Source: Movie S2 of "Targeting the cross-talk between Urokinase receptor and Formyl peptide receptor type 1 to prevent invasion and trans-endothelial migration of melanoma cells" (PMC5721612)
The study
The authors study two receptors, the urokinase receptor (uPAR) and formyl peptide receptor type 1 (FPR1), in the movement of cultured human melanoma cells. They use migration, invasion and wound-healing assays.

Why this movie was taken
It is part of a comparison of two melanoma lines chosen for different uPAR levels, A375 (high) and M14 (low). This movie shows untreated M14 cells; a separate movie shows A375. A confluent layer in a 24-well plate was scratched with a sterile pipette tip and kept in growth medium at 37 °C, 5% CO2, on an inverted microscope. There is a single greyscale panel, with no fluorescent marker described. One field including the scratch was imaged every 30 min for 24 h according to the caption; the file has 40 frames, so the exact time covered is unsure. Original magnification is given as 50x for the matching figure; no clock or scale bar is visible in the first and last frames.

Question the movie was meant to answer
How do the M14 cells and the width of the scratch change over the recording, if at all, and how fast?

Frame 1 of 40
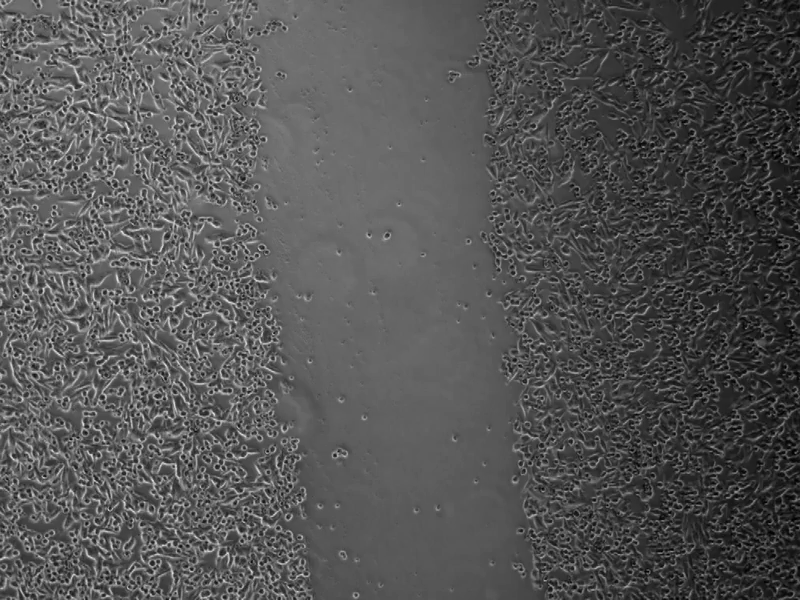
M14 melanoma cells here have just lost a strip of their layer to the pipette tip, and the cells along both cut borders now have open substrate on one side. Melanoma cells in culture typically crawl as loosely coupled individuals: actin polymerisation pushes a protrusion forward, integrins anchor it, and actomyosin contraction brings up the rear. From other work, uPAR concentrates urokinase at the cell surface, binds vitronectin, and cooperates with integrins and FPR1 to promote this crawling. M14 carries little uPAR, so the untreated cells test how far they invade a gap with a weak version of that system. Growth medium also permits division, so crowding by new cells could add to closure.

At this point the wound is essentially unoccupied, spanning a little over a quarter of the field, with only scattered round cells or fragments, probably left by the scratch. The flanking layers mix spindle-shaped, spread cells with many rounded ones and small cell-free spaces, so they are dense but not a sealed epithelial-like sheet. Many border cells are round, probably from mechanical disturbance or incomplete spreading, though some could be dividing. Few extend clear protrusions into the gap, so directed invasion is not yet evident.

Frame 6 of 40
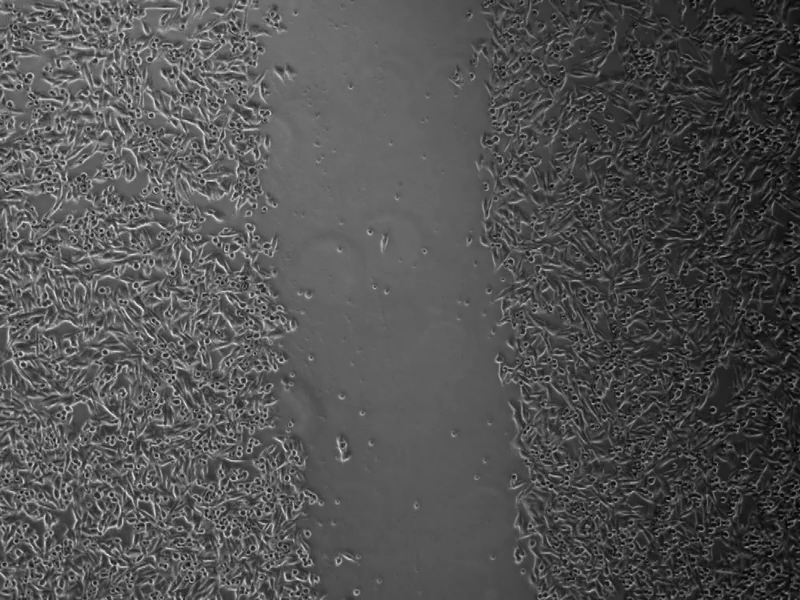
M14 cells are mainly re-establishing adhesion and shape after the scratch, with very little invasion so far. Several cells stranded in the gap have changed from round to elongated and attached, the central one within the first frame or two. They are therefore living cells, though other small round bodies beside them have not spread and may be debris or dying cells. Along both borders, more cells are now spindle-shaped and flattened, which supports the earlier idea that many round cells there had not yet spread. Probably integrins are re-engaging the substrate and actin is rebuilding protrusions.

A few border cells now extend into the gap, mostly on the brighter flank, but the borders have shifted by less than about a tenth of the gap width. Many cells on the opposite border lie along the cut, so their elongation has not become directed crawling. Cells within the layers also rearrange, suggesting that they can move without a strong bias toward the wound. Division cannot be judged at this scale.

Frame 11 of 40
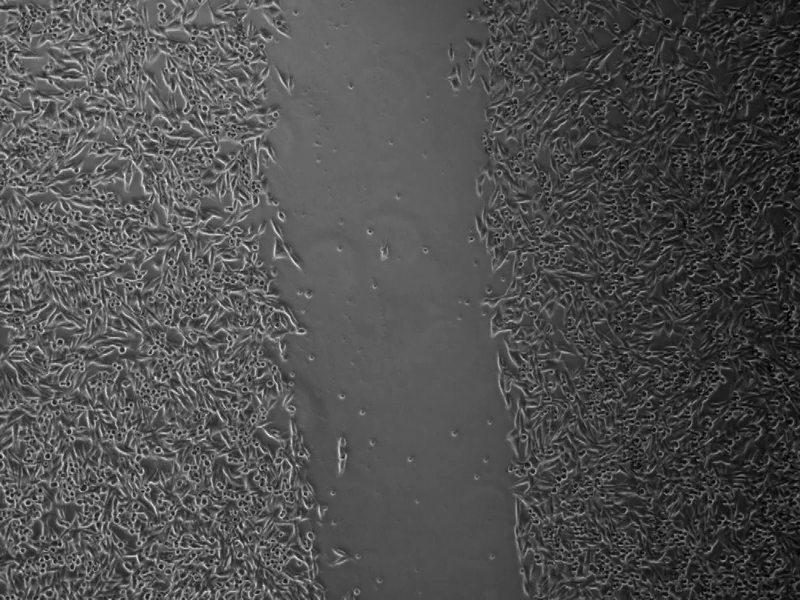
M14 border cells continue to spread and polarise, and the borders now creep inward a little faster than in the first hours. Over roughly 2.5 to 3 h, rounded cells at both edges give way to spindles, and the gap loses about 5-6% of its starting width, unevenly and without a moving sheet. Most of that comes from the brighter flank, where single cells and small groups slant into the gap; at mid-height one spindle reaches out from the border while still joined to a neighbour behind it.

On the opposite border, many cells still lie along the cut, increasingly as a thin, continuous rim in its lower half. Neighbour contacts or a scored substrate may be guiding their long axes; either would keep protrusion from becoming forward travel. Stranded cells lengthen or retract and shift by about half a body at most, so free space alone does not make them travel far.

Inside the layers, small openings shift and on balance begin to fill, so part of the cells' spreading and motility goes into gaps among neighbours. This fits weak uPAR-supported crawling, though without a comparison it cannot show the cause.

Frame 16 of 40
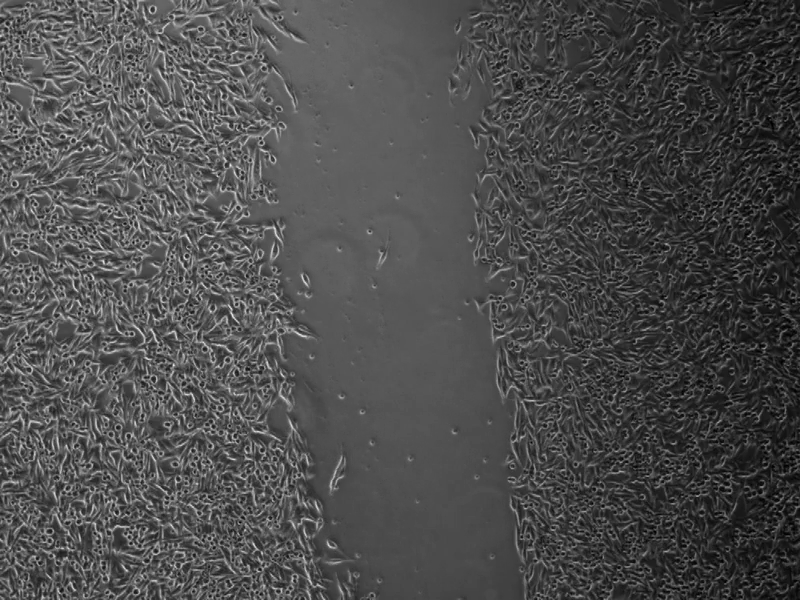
M14 border cells are now turning some of their elongation into forward movement, but one cell at a time and slowly. On the brighter flank, spindles near the upper end reach further into the gap. At mid-height the outermost cell crawls clear of its partner: its body compacts at the front, and a thin tether stretches back to the partner and then disappears, while the partner stays at the border. A trailing tether that gives way fits actomyosin drawing the body forward until the rear adhesion releases.

The upper part of the opposite border also loosens into short projections, while its lower rim still lies along the cut and hardly shifts. Overall, the gap narrows by about 4% of its starting width over about 2.5 h, unevenly and with no burst.

A small group of stranded cells in the lower gap slides roughly half its length along the scratch, and the central stranded cell drifts the same way behind a long tail, so isolated cells can crawl, but not necessarily across the gap. Openings within the layers keep shrinking, so many cells move into nearer spaces. Weak directional persistence, more than immobility, probably limits closure.

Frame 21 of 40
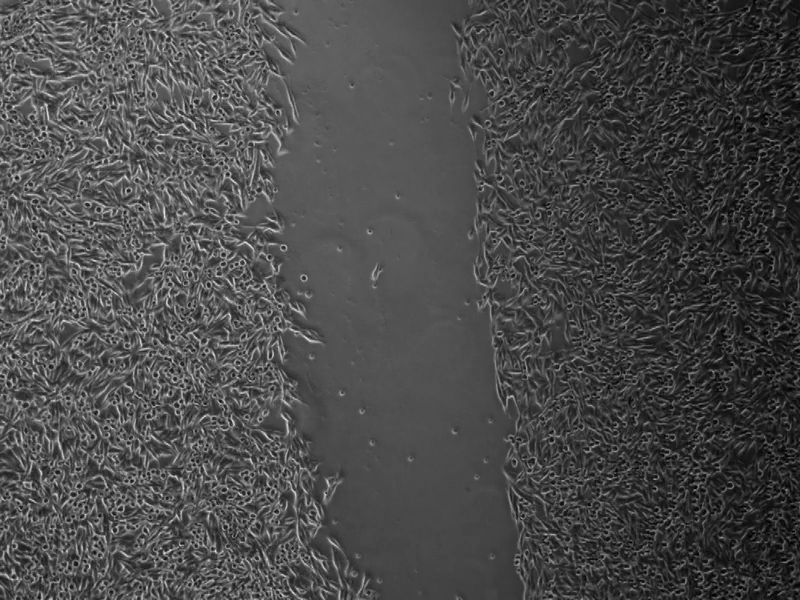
M14 cells keep trading places near the gap without filling it, and the gap loses about 4% more of its starting width over about 2.5 h. The clearest advance is low on the brighter flank, where a group of spindles pushes forward and takes in the lowest stranded pair. The small stranded group above it slides along the scratch and slightly back, so that it nearly touches the border by the end: the layer and the stranded cells meet, and the latter do not lead the layer across. The central stranded cell also travels most of a body length along the scratch, leaving a long, thin tail behind it, which supports poor bias toward the opposite border.

At mid-height, the cell that had crawled off the border keeps its place with a trailing tail for about an hour, then rounds up within a single frame and stays round for at least the next hour; a border cell near it rounds up too. Loss of adhesion or mitotic rounding could explain this, and no daughters are visible. Its earlier step forward has therefore not become sustained travel.

On the opposite flank the thin rim of cells aligned with the cut extends upward with almost no advance, so neighbour-guided alignment probably still competes with invasion.

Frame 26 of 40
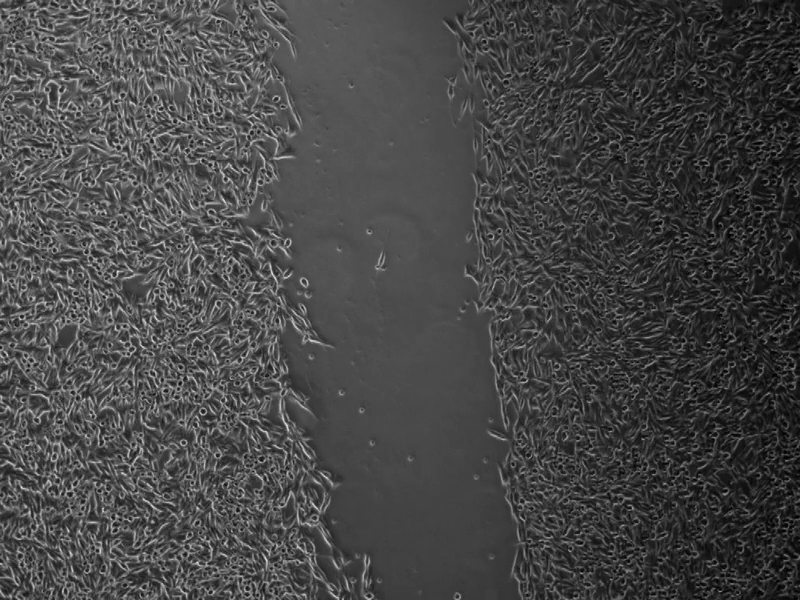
M14 cells keep closing the gap at about the same slow pace, another 3-4% of its starting width over about 2.5 h, with the two flanks now contributing about equally. Low on the brighter flank the small stranded group joins the border, which adds its area to the layer, and beside it a spindle stands up from the edge and points along the scratch.

At mid-height on that flank, a leading spindle with neighbours filed behind it extends a thin process by about a third of a cell length into the gap. Its body follows only partly, so protrusion and probably adhesion run ahead of contraction. On the opposite flank one cell swings off the aligned rim early on and reaches a little further out, while its base stays with the rim.

The central stranded cell, which had been moving one way along the scratch, now reverses and moves back by about half a body length, so it keeps its axis but loses its direction. The rounded cell at mid-height stays round for most of the interval and becomes only slightly oval, for longer than mitotic rounding usually lasts; this favours lost adhesion or a dying cell. Inside the layer one opening shrinks as another appears.

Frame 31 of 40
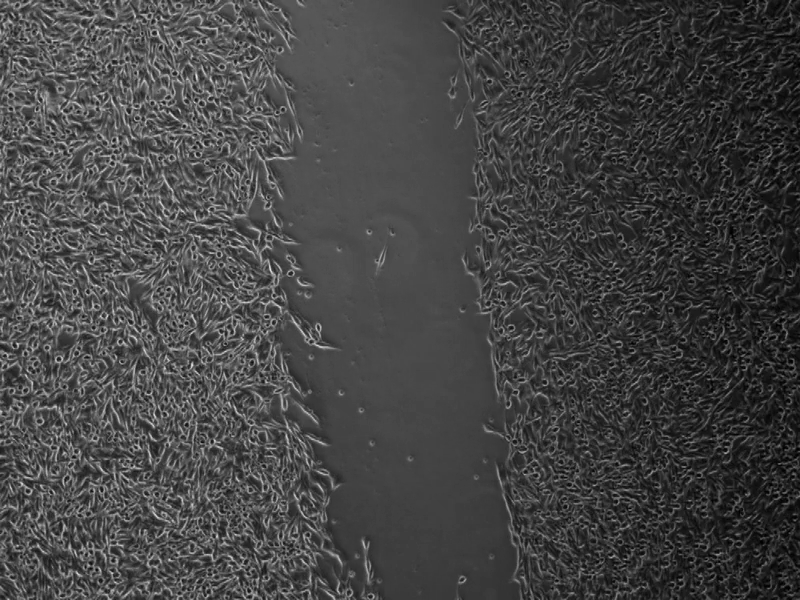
M14 cells are still probing the gap more than crossing it, and narrowing slows to about 2-3% of the starting width over about 2.5 h. On the brighter flank, the leading spindle at mid-height creeps forward by only a fraction of its length, but the cells behind use it as a path: a compact, oval neighbour slides along the file toward the front. Adhesion there seems stable enough to carry traction for more than one cell. Further down, a spindle newly angles outward, and at the lowest part of the flank a file of spindles slides along the scratch.

The rounded cell at mid-height stays round or oval for most of the interval, then flattens into a crescent near its neighbours at the end. This weakens the dying-cell reading and favours slow re-attachment. The central stranded cell lengthens again without travelling far, so protrusion and retraction cycle with little net displacement.

The opposite rim remains mostly aligned with the cut, although at its far upper end a spindle swings outward and begins to point into the gap. Inside the layer, one opening shrinks while another lengthens between neighbours, so motility persists without becoming directed toward the wound.

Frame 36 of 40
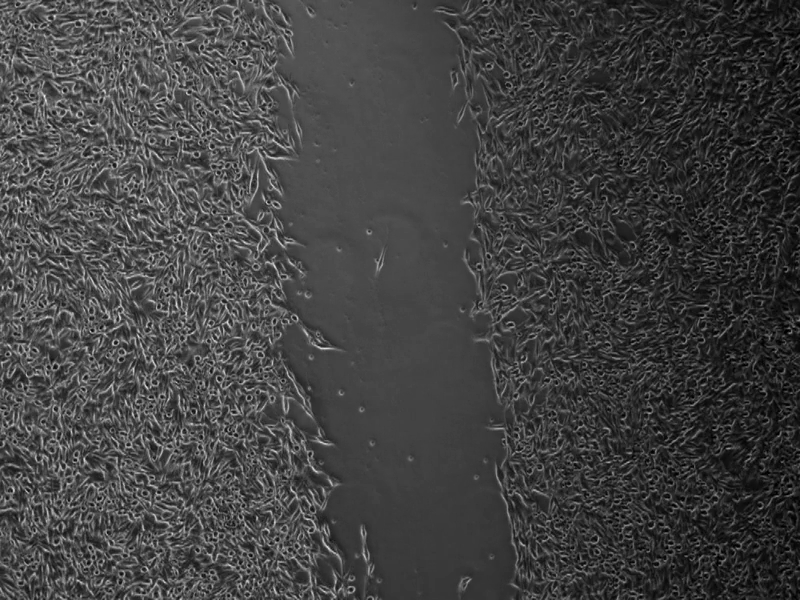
M14 borders now stop advancing: the gap does not measurably narrow over about 2.5 h, although a few single cells still travel. At the upper end of the opposite flank the outward-pointing spindle crawls into the gap, body as well as tip, by about a quarter of its length. At the upper end of the brighter flank a tailed cell moves in from beyond the field, and at the lowest part a file of spindles slides along the scratch. Motility is therefore intact, but too few cells use it to move the edge.

At mid-height, the cell that had re-attached spreads into a spindle for about an hour, then loses its sharp outline and turns granular, leaving fragments; its neighbour begins to look the same. These cells are probably dying, so loss at the front cancels some of the gain, although the cause is not visible. The long process just below keeps its tip almost in place while the compact body on it flattens into a spindle.

Lower on that flank, spindles that slanted outward come to lie more along the border and bridge a cell-free pocket, leaving a smoother edge. Neighbour contacts probably redirect them. The central stranded cell hardly moves. Weak uPAR-dependent adhesion signalling could contribute, but this movie cannot test that.

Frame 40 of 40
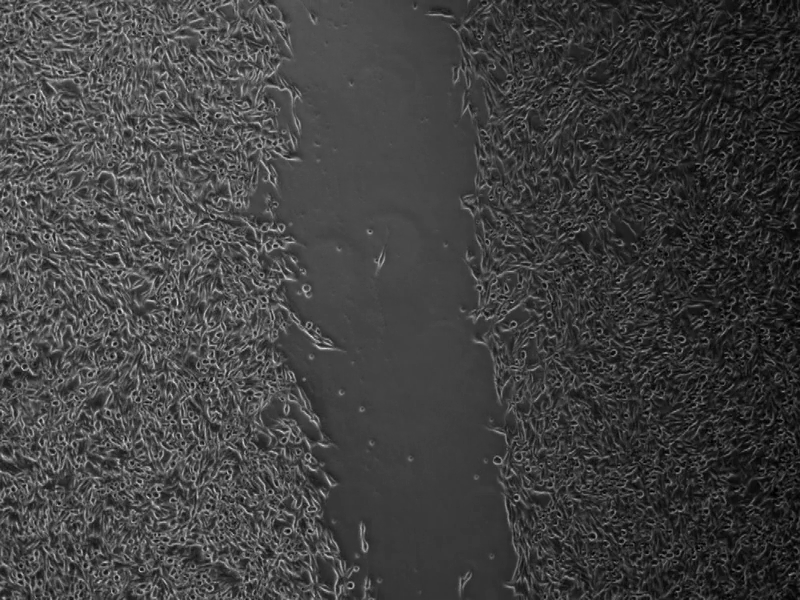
M14 cells end the recording with the wound still open, and over this last interval of about 2 h the borders make almost no net advance. The gap now spans about a fifth of the field, from 27% at the start. Closure over roughly 20 to 24 h is therefore a little under a quarter, about 70% of it in the first half.

A few single cells still crawl. The spindle at the upper end of the opposite flank moves further into the gap, trailing away from the rim; the tailed cell opposite it edges forward; and the lowest spindle slides on along the scratch, separating from its follower. At mid-height on the brighter flank a second cell turns granular like the one lost before it, so probably also dies, and several border cells round up. A round cell also appears on the lower aligned rim; weakened adhesion, entry into mitosis or a settling loose cell could explain it, and no daughters can be resolved.

The long mid-height process keeps its tip in place while more cell bodies line up along it, so neighbours probably follow the anchored cell without driving it forward. The central stranded cell barely moves.

Motility thus persists in individuals without moving the front. That fits low uPAR but does not prove it: in HEK-293 cells, those lacking uPAR also migrate well toward serum (PMC3897705). Receptor perturbation would be needed to test the cause.

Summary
M14 melanoma cells crawl by extending protrusions, anchoring them to the substrate and drawing the body forward. Here those steps rarely combine into sustained travel into the wound. Over about the first 5 h (frames 1–11), rounded border cells spread into spindles and stranded survivors attached, so early closure partly reflects recovery from scratching. Between about 5 and 15 h (frames 11–31), individual cells and small groups advanced on both flanks, most clearly low on the brighter flank, where the edge absorbed stranded cells. Meanwhile the layers filled most of their internal openings. From about 15 h the borders almost stopped, although a few single cells kept crawling. At mid-height one cell left the border, rounded up for hours, re-attached and then turned granular, probably dying, and its neighbour followed. Many cells on the opposite border stayed aligned with the cut. Motility therefore persisted with little direction. Times assume 30 min per frame, giving 19.5 h in total; if the file spans 24 h, they are about a fifth longer.

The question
The scratch narrows slowly and stays open. Its width falls from about 27% of the field in frame 1 to 24–25% in frame 11, 22–23% in frame 21, 20–22% in frame 31 and 20–21% in frame 40. That is 22–25% closure, averaging a little over 1% of the starting width per hour. About 70% comes before frame 21 and over 90% before frame 31. The cells change from partly rounded to mainly spindle-shaped, then rearrange locally. In the companion A375 movie, of the same number of frames, the gap loses about half its area. The movie answers the question clearly for extent and trend, but only partly for rate: timing is uncertain, there is no scale bar and this is one field. It cannot show that low uPAR is the cause; other cells without uPAR migrate well toward serum (PMC3897705).

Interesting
First, many cells on the darker flank become a rim parallel to the cut (frames 11–40). Neighbour contacts or grooves scored by the tip may steer them. The rim slows but does not block invasion: that border supplies roughly 40% of the closure. The alignment is clear, the cause uncertain. Compare scratches with removable-barrier gaps, and stain actin and adhesions.

Second, the central stranded cell crawls nearly two body lengths along the scratch by frame 21, then partly reverses, moving little across it. A lower stranded group and a late file of spindles also move mainly along the scratch. Isolation alone does not send cells across; grooves or altered matrix could bias their axis. With so few cells, confidence is low. Track many isolated cells on intact, scored and vitronectin-coated plastic.

Third, cells fill spaces inside the layers more fully than the wound. Cell-free area there drops from roughly 6–10% to 1–3%, mostly by frame 21, whereas the edge stalls after frame 31. Filling is clear; whether spreading, local crawling or division does it is not. Label nuclei, count divisions and deaths, and track cells with and without a proliferation blocker.

